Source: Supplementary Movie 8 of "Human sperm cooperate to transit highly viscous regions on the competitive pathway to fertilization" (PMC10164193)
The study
The authors place human semen against media of different viscosity in a microfluidic channel (100 µm high, 1 mm wide), to mimic viscosity contrasts in the female reproductive tract, and film how sperm swim, singly or in physical contact with each other.

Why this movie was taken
It belongs to the experiments in which semen is put next to a 65 cP medium, which in turn meets a lower-viscosity medium, here 15 cP. Both media are polyvinylpyrrolidone (PVP) dissolved in PureSperm medium. The movie follows a sperm group (sperm in contact with each other) passing from the 65 cP into the 15 cP medium. It is a single grayscale view, with no stain or fluorescent marker described; the assay was viewed with an EVOS microscope at 20x. Other sperm and out-of-focus objects are also in view. No clock or scale bar is visible in the frames supplied, and the frame interval, playback speed and semen source (frozen donor or fresh patient) are not stated for this movie.

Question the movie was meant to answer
How do the sperm in the group move, and what happens to their contact with each other, as the surrounding viscosity changes?

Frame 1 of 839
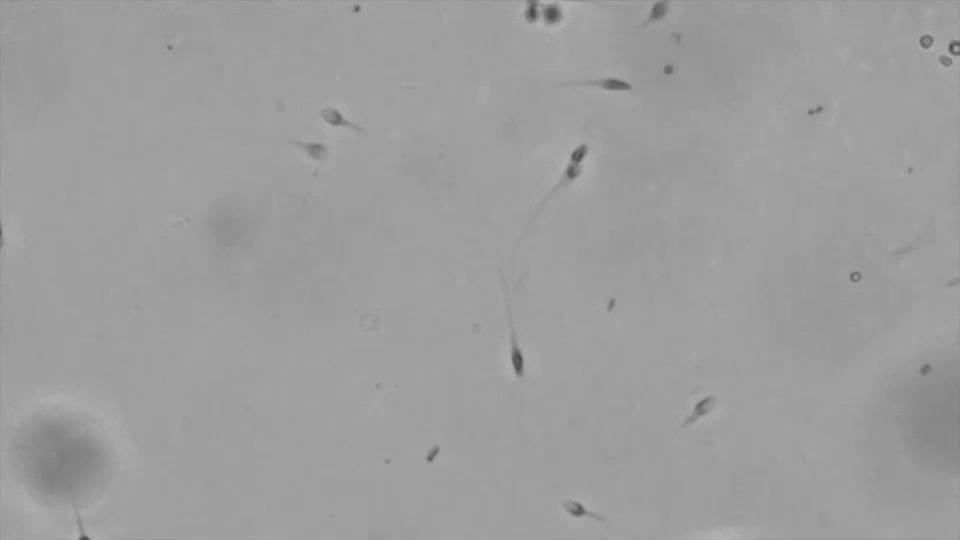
Human sperm are self-propelled cells: the head carries the condensed nucleus and acrosome, the midpiece carries mitochondria, and the long flagellum is bent by dynein motors sliding the microtubule doublets of its axoneme. At this scale drag dominates and inertia is negligible, so a cell advances only while its flagellum beats. Surrounding viscosity therefore shapes the waveform; in other work, thick media damp bending near the head, reduce head yaw and confine waves to the distal tail. Close neighbours can also couple through the fluid or by direct contact. The experiment asks whether contact and coordinated swimming persist when a group moves from 65 to 15 cP, where viscous resistance drops.

The likely group is a pair near the centre, whose heads lie one just behind the other and point the same way, with their proximal flagella merging into what looks like one strand. The heads seem to touch, though overlap at different depths could look similar. A third sperm faces away from them, its tail reaching toward theirs, but the faint distal ends leave any contact unresolved. Other sperm lie scattered, mostly single and pointing in various directions. One frame cannot show who is motile, and the viscosity boundary is not visible, so the pair's medium is uncertain; it is presumably still the 65 cP side.

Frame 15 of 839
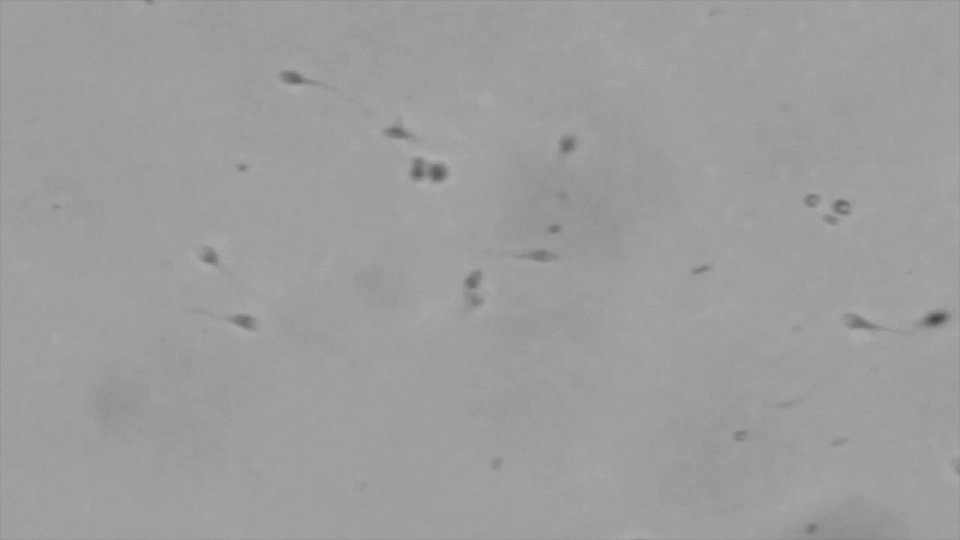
The paired sperm are actively swimming and stay together. Measured against debris, because the whole field was moved to recentre them, they advance roughly two head lengths in the direction their heads point. The heads stay one behind the other at nearly the same spacing while their shared axis swings slightly. Sticking could hold them, or matched flagellar beating; their faint tails do not yet distinguish these.

The third sperm is not part of this group: it swims the opposite way, and the gap widens until it leaves the field. Lone neighbours progress too, and the pair is no faster than the clearest of them, so contact gives no evident speed gain here. Several heads alternate between broad and pale and narrow and dark. Since human sperm heads are flattened, this probably means the cells roll as they swim. Nothing yet shows a viscosity change; the pair is presumably still in 65 cP.

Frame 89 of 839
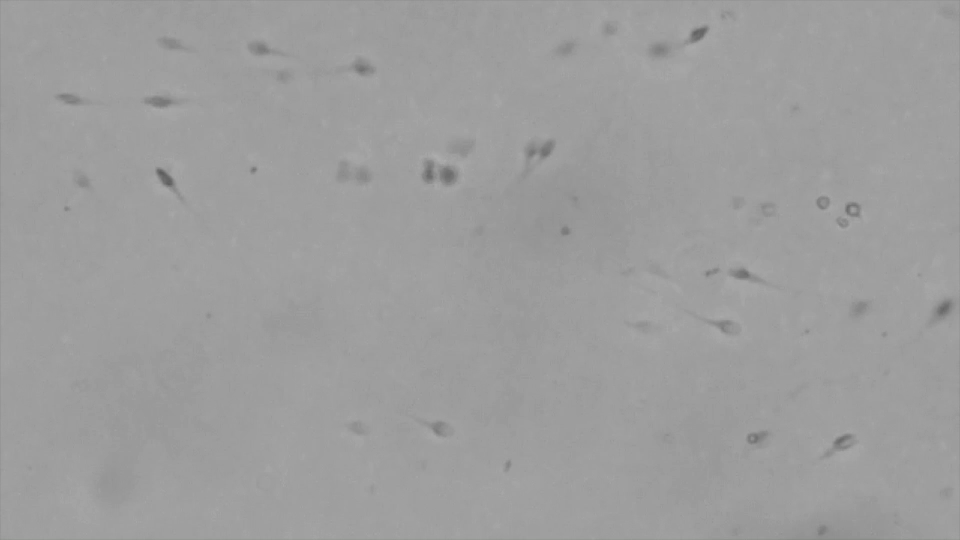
The pair keeps swimming as one unit, covering about six head lengths along a nearly straight, gently bending path at a fairly even pace. The cells stay close, but the heads change places: one behind the other at first, then side by side, almost superimposed, staggered, overlapping and finally side by side again. That corrects my earlier impression of a fixed in-line order. Probably the two roll around their shared swimming axis, as lone sperm roll on their own, although sliding past each other would look partly similar. Their proximal tails keep converging behind the heads, which makes contact near the necks or along the flagella more likely than chance overlap, but the faint tails cannot show whether the beats are synchronised.

Single sperm nearby range from slower to clearly faster than the pair, so contact still brings no evident speed advantage. Nothing yet signals a drop in viscosity. The pale doubles are blended images from the field shift, not newly arrived sperm.

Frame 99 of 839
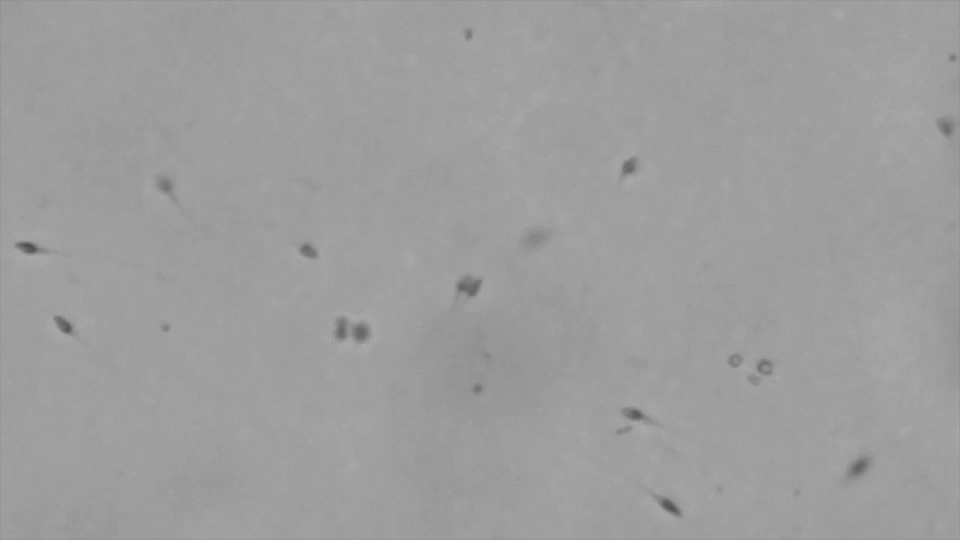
The pair keeps swimming as a unit, advancing about one head length relative to stationary debris, in the direction its heads point. Side by side at first, the two heads draw into a compact, partly overlapping shape, while two separate proximal tails still converge just behind them. That supports two cells in contact near their necks or proximal flagella, probably rolling together, although a small slide of one head past the other would look similar. More distal flagella are too faint to show whether the beats are phase-locked.

Two other sperm give a useful contrast: their flagella appear to cross or lie together, yet they swim away from each other and their heads separate by about two head lengths. Simple tail overlap therefore does not necessarily hold cells together; the pair's alignment in the same direction probably helps. One of these sperm is slower than the pair and the other faster. The pair shows no sudden speed-up or loosening that would suggest it has entered thinner medium.

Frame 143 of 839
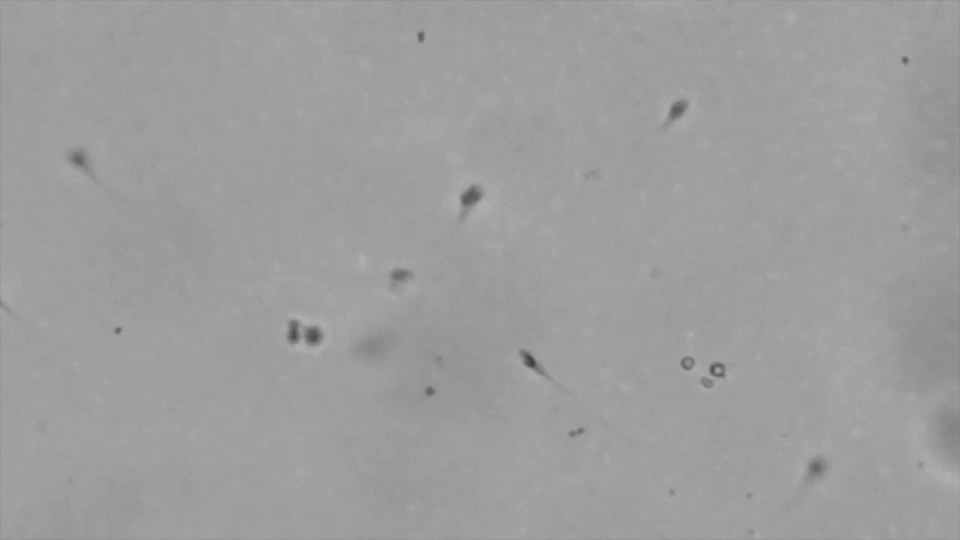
The pair is still coupled and swims about four head lengths at much the same pace as before, so nothing suggests it has reached the thinner medium. The heads appear separate and side by side, merge, spread again as two broad, pale ovals, then collapse into one narrow, dark profile above a single tail strand. This strengthens the rolling interpretation: both flattened heads seem to turn face-on and edge-on together, as expected if the two cells roll as a unit, though sliding may contribute. The tails repeatedly separate near the heads and converge behind them, consistent with contact along the flagella; their beat phase remains unresolved.

A blurred sperm swims past in the opposite direction, probably at another depth, without dislodging the pair. A sharper single sperm outpaces the pair and ends just behind it, near the line of its tails, but has not visibly joined. The two sperm whose flagella earlier seemed to cross keep moving apart.

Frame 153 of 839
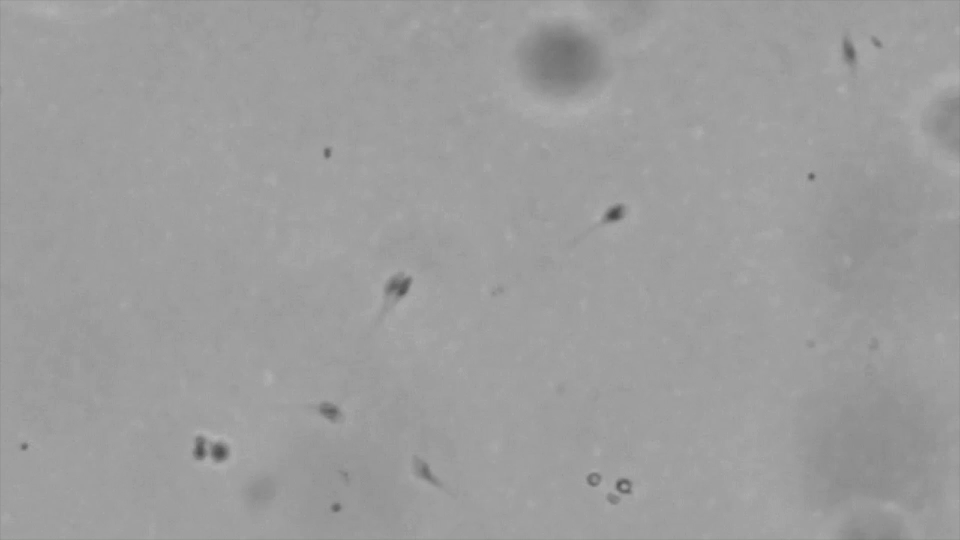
The two sperm keep swimming as a unit, advancing a little over one head length relative to stationary debris, in the direction their heads point. The heads open from a compact, overlapping profile into two narrow, slightly staggered profiles with a thin gap between them, while their proximal tails still run back together. This is another turn of the same cycle, probably joint rolling, though a small slide is possible. Head spacing clearly varies without the cells parting, which again suggests that the coupling lies mainly at the necks or along the flagella.

The single sperm that was just behind the pair does not join. It heads across and away from the pair's path, and the gap widens, so brief proximity is not enough for attachment. The sperm ahead travels about as far as the pair, while another nearby advances only about half as far. The pair's pace and contact give no sign yet of the thinner medium.

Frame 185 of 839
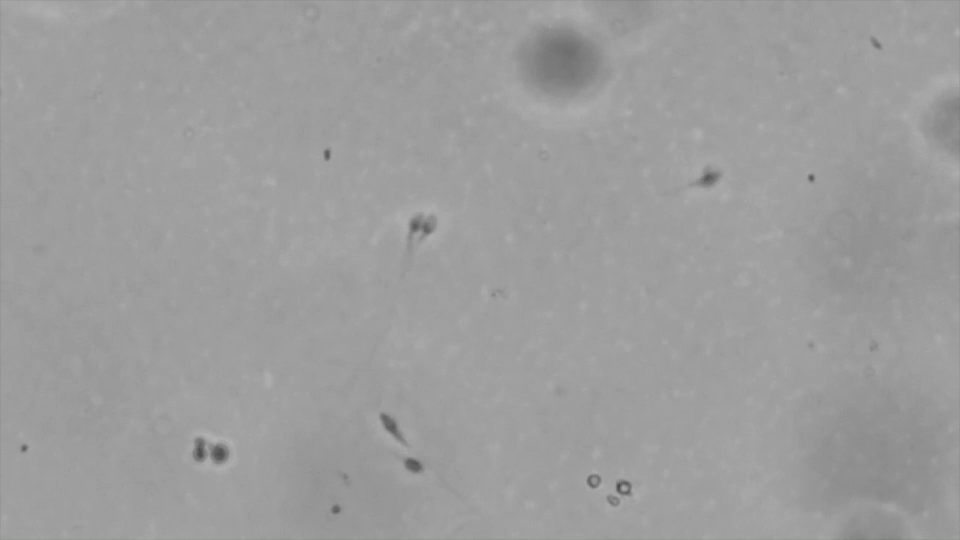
The two coupled sperm keep swimming together, covering about three head lengths at roughly their earlier pace, while their path bends gently. They briefly present one narrow, dark profile above a single sharp tail strand, then open into two broad, pale heads that stay side by side, with tails running back together. The simultaneous change in both heads again favours rolling as a unit. The longer side-by-side phase may mean the roll is uneven or has slowed, but focus changes and small slides could contribute. Staying close through the turn suggests that their propulsion remains well aligned, though beat phase is unresolved.

Nearby, the sperm that failed to join the pair meets another head-on. Their heads come together and seem to overlap, then pass, leaving their tails alongside each other. Each continues its own way, so this encounter has not produced a co-swimming pair. The single sperm ahead now outpaces the pair. Neither speed nor contact yet indicates thinner medium.

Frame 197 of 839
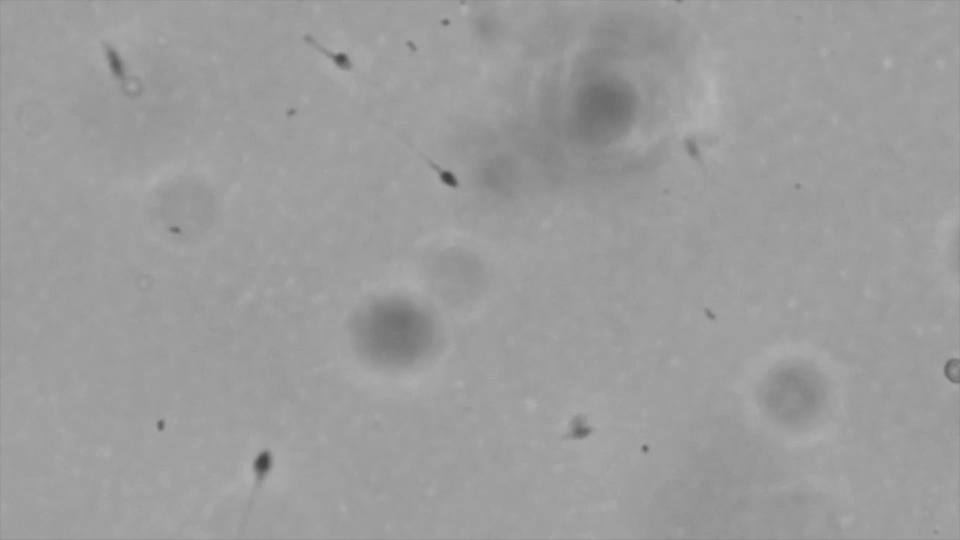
The coupled sperm are still swimming as one unit. Measured against stationary debris, they advance a little over one head length along their heading, at roughly their earlier pace; the apparent jump is a large recentring of the field. Their two broad, pale heads close into a single narrow, dark profile with one visible proximal tail strand. This ends the longer side-by-side phase and favours a slow or uneven joint roll over loss of contact, although one head sliding over the other remains possible.

The single sperm ahead covers slightly more ground, and its head turns from narrow and dark to broad and pale, consistent with ordinary rolling by one cell. Newly visible ahead are two sperm pointing the same way, one behind the other. Their heads are well apart and contact is not resolved, so shared direction alone does not make them a group. The sperm that met head-on are now out of view. The pair shows no speed change or loosening that would mark entry into thinner medium.

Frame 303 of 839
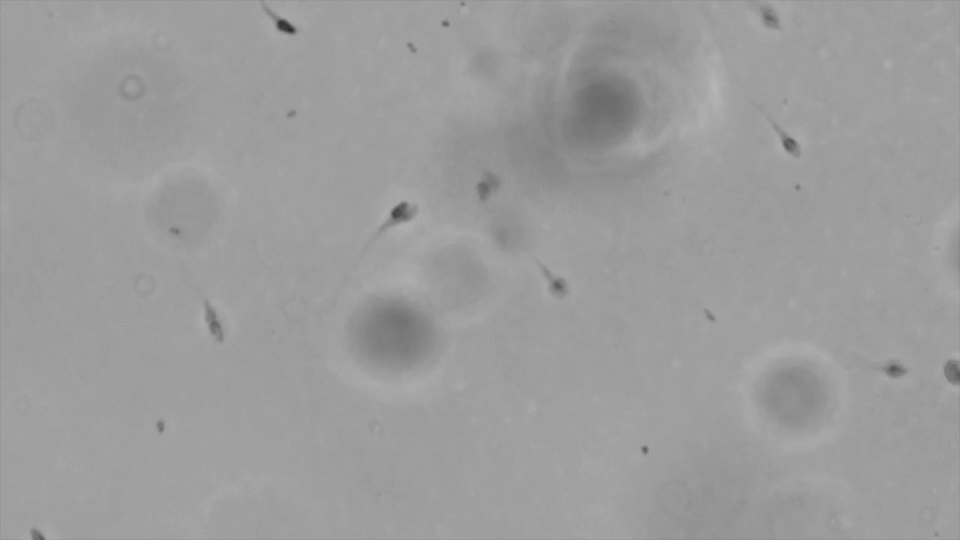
The coupled sperm remain one propulsive unit, but their heads now open and close much faster. Earlier the compact, dark profile came back about every 24 frames; here it returns about every 11, with broad, pale or side-by-side heads between. Joint rolling at roughly double the previous rate would explain this. In bull sperm, rolling quickens as viscosity falls (PMC8387022), so thinner medium is one possibility. Yet forward pace rises only slightly, to about eleven head lengths over the interval, and single sperm do not turn their heads noticeably faster than before, so a changed beat or head arrangement within the pair is as likely. Contact stays intact along a gently bending path.

The single sperm swimming alongside covers slightly more ground than the pair. The two sperm I described as pointing the same way are not travelling together: the front one advances at about half the pair's pace, while the rear one moves tail-first by nearly three head lengths. Stationary debris rules out bulk flow. Its visible tail is short and thick and ends in a small knob, so its flagellum is probably folded back on itself, but its far end is not resolved here.

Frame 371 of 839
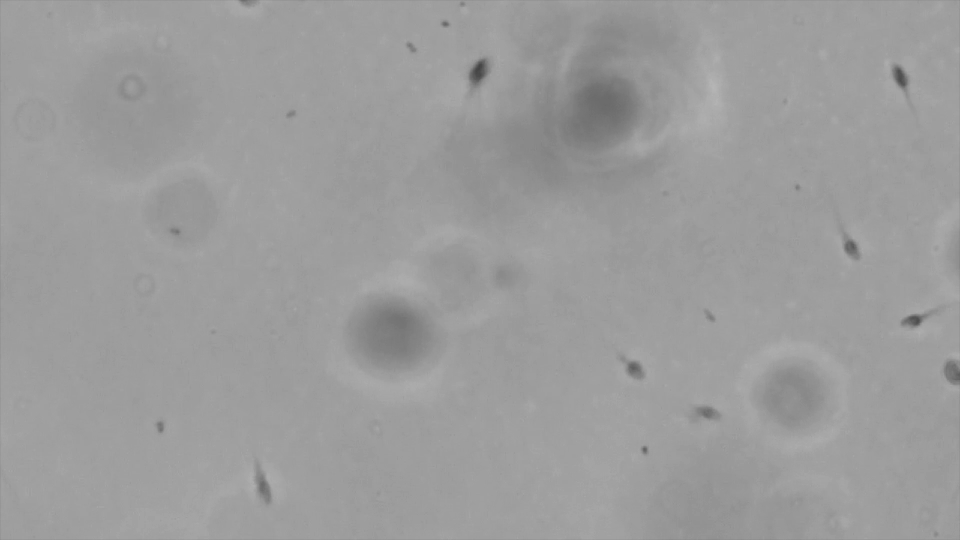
The coupled sperm remain one propulsive unit, swimming about six and a half head lengths along a nearly straight path. They are slow at first, covering about one and a half head lengths in the first third of the interval, then roughly two thirds faster. This brings the average back to about its earlier level, so it looks more like uneven thrust or out-of-plane motion than entry into thinner medium. During the slow phase the rapid opening and closing of the heads also pauses: they stay spread, and two separate proximal tails form a fork. Quick cycling then resumes with the faster swimming, so thrust and joint rolling probably depend on the same flagellar beat.

A faster sperm moving at about twice the pair's pace catches a slower one from behind, comes close enough to touch or overlap it, runs briefly alongside, then pulls ahead. Shared heading plus close proximity is therefore not enough for lasting coupling; mismatched speed probably matters. The tail-first sperm keeps retreating until it leaves view; a faint strand just ahead of its head would fit a folded flagellum whose free end beats on the head side.

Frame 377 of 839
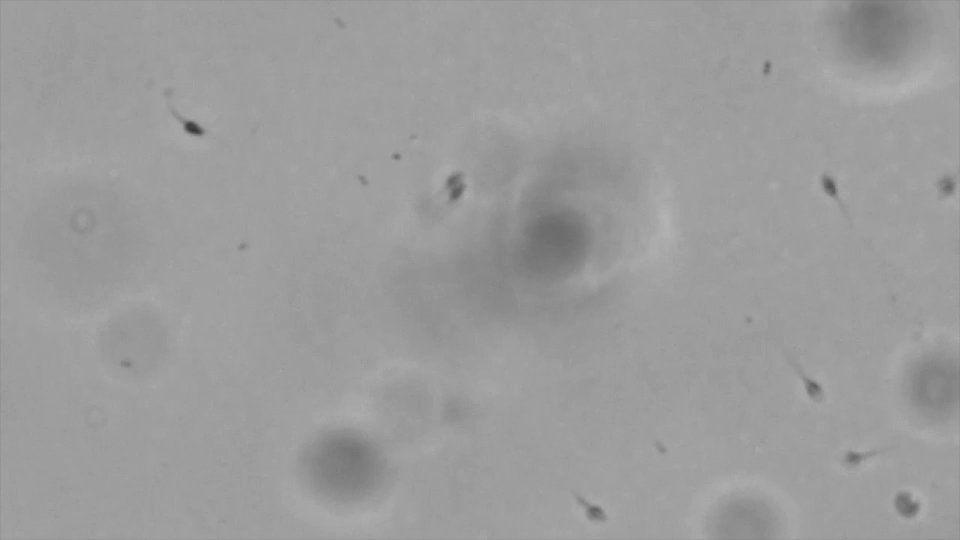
The coupled sperm are still swimming as one unit, advancing roughly one head length against stationary debris in the direction their heads point; most of their apparent displacement is the field being recentred. The single dark profile opens first into two staggered heads, then into two closely packed heads lying side by side with a thin gap between them. This is another opening phase of the cycle seen before, best explained by joint rolling, with sliding still possible. Their tails are too faint here to test whether contact or beating behind the heads has changed.

Their progress may be slightly brisker than their recent average, but the interval is short and the head rearrangement itself shifts the pair's apparent position. A single sperm covers about the same distance while others advance only about half as far, so contact is not clearly slowing the pair. Nothing here establishes entry into the 15 cP medium.

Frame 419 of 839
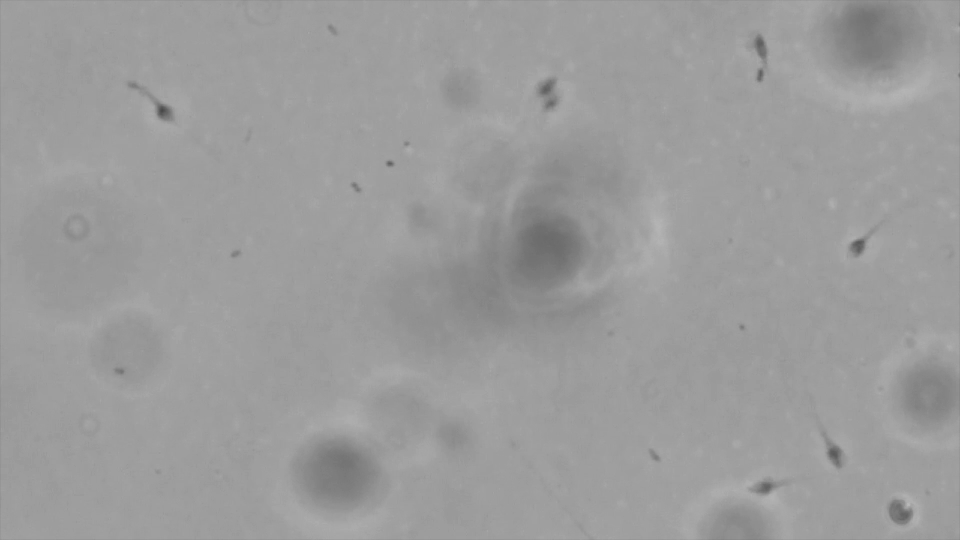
The pair picks up speed without separating. Against stationary debris it covers between five and a half and six head lengths, about 40% faster than in the long interval before, and accelerates as it goes: it starts near its earlier pace and is fastest at the end. Lower drag at the edge of the 15 cP medium could explain this, but a stronger beat or closer flagellar phasing would look similar, and the boundary itself is not visible. One single sperm slightly outpaces the pair, while others cover about half to two thirds of its distance, so contact alone need not be the cause.

The heads run quickly through side-by-side, merged, staggered and pale, defocused arrangements. They finish as two staggered heads with a visible gap. This fits continued rolling with larger side-to-side swing, as expected in thinner fluid. The gap could be early loosening, but earlier gaps closed again.

The tail-first sperm is back in view and still retreating. Its tail ends in a small loop, and a faint filament runs out beyond the tip of its head. It probably has a hairpin-bent flagellum whose free end beats on the head side and pushes the bend forward; mouse sperm with such tails also progress backward (PMC9941515).

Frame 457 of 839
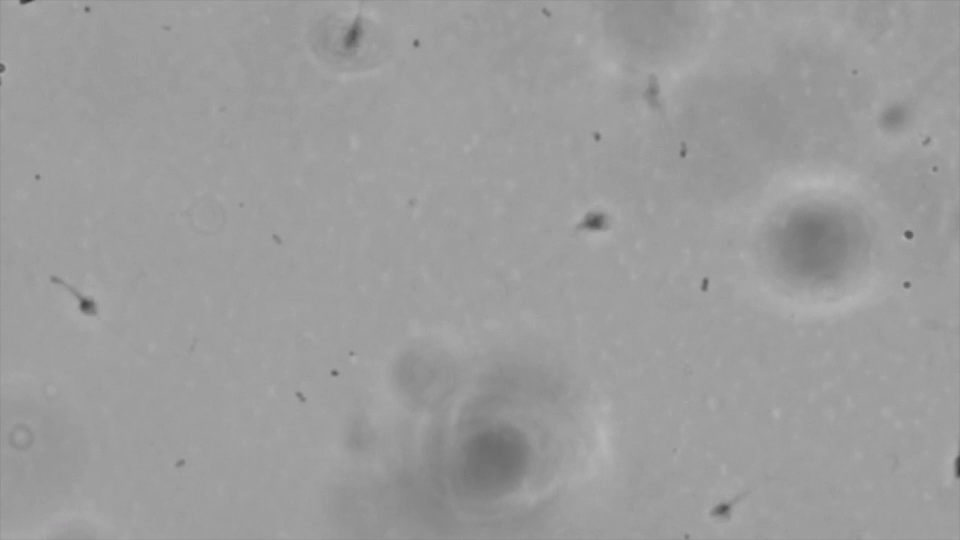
The coupled sperm keep up their faster swimming and are still together. Against stationary debris they cover about five head lengths, roughly the rate of the previous interval and without its slow start. A pace sustained this long is harder to explain as a brief burst, so lower drag in or near the 15 cP medium becomes more plausible. Still, one single sperm is a little faster than the pair and another somewhat slower, while the tail-first sperm backs up by only about one head length, so differences between cells remain large and the boundary is unseen.

The gap I raised as possible loosening closes. The heads spread into a broad, forked shape, merge into one dark profile, reopen as two heads with two separate tail strands, then compact again. Continued joint rolling with attachment behind the heads fits this better than detachment. Thinner fluid, if they have reached it, has not yet broken the contact; whether their beats are synchronised remains unresolved.

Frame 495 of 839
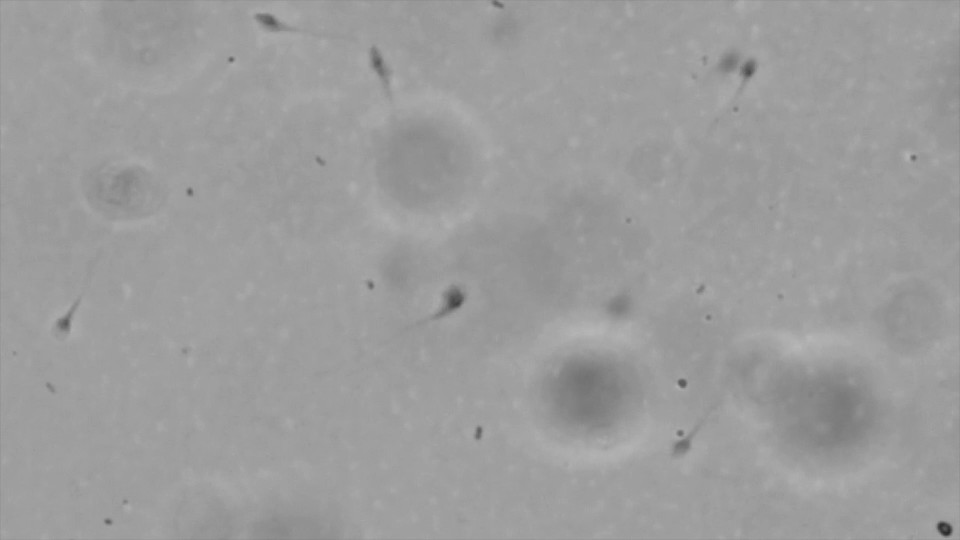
The coupled sperm are still swimming as one unit but have lost part of their extra speed. Against stationary debris they cover between four and five head lengths, a little below the last interval but still about a fifth to a quarter above their early rate. Lower drag in or near the 15 cP medium remains plausible, though unproven: one single sperm swims about half again as fast as the pair, two slightly faster and two others only about half as fast.

The heads pass from a compact profile to two narrow, staggered heads with a thin gap, then to a broad, pale shape, then close again above one tail strand, so joint rolling continues with attachment probably behind the heads. Their shared axis also swings visibly as they advance, as expected if thinner fluid restrains head yaw less, although uneven beating would do the same. The pair ends on top of a small debris particle, which darkens the head profile without stopping it. Flagellar synchrony remains unresolved.

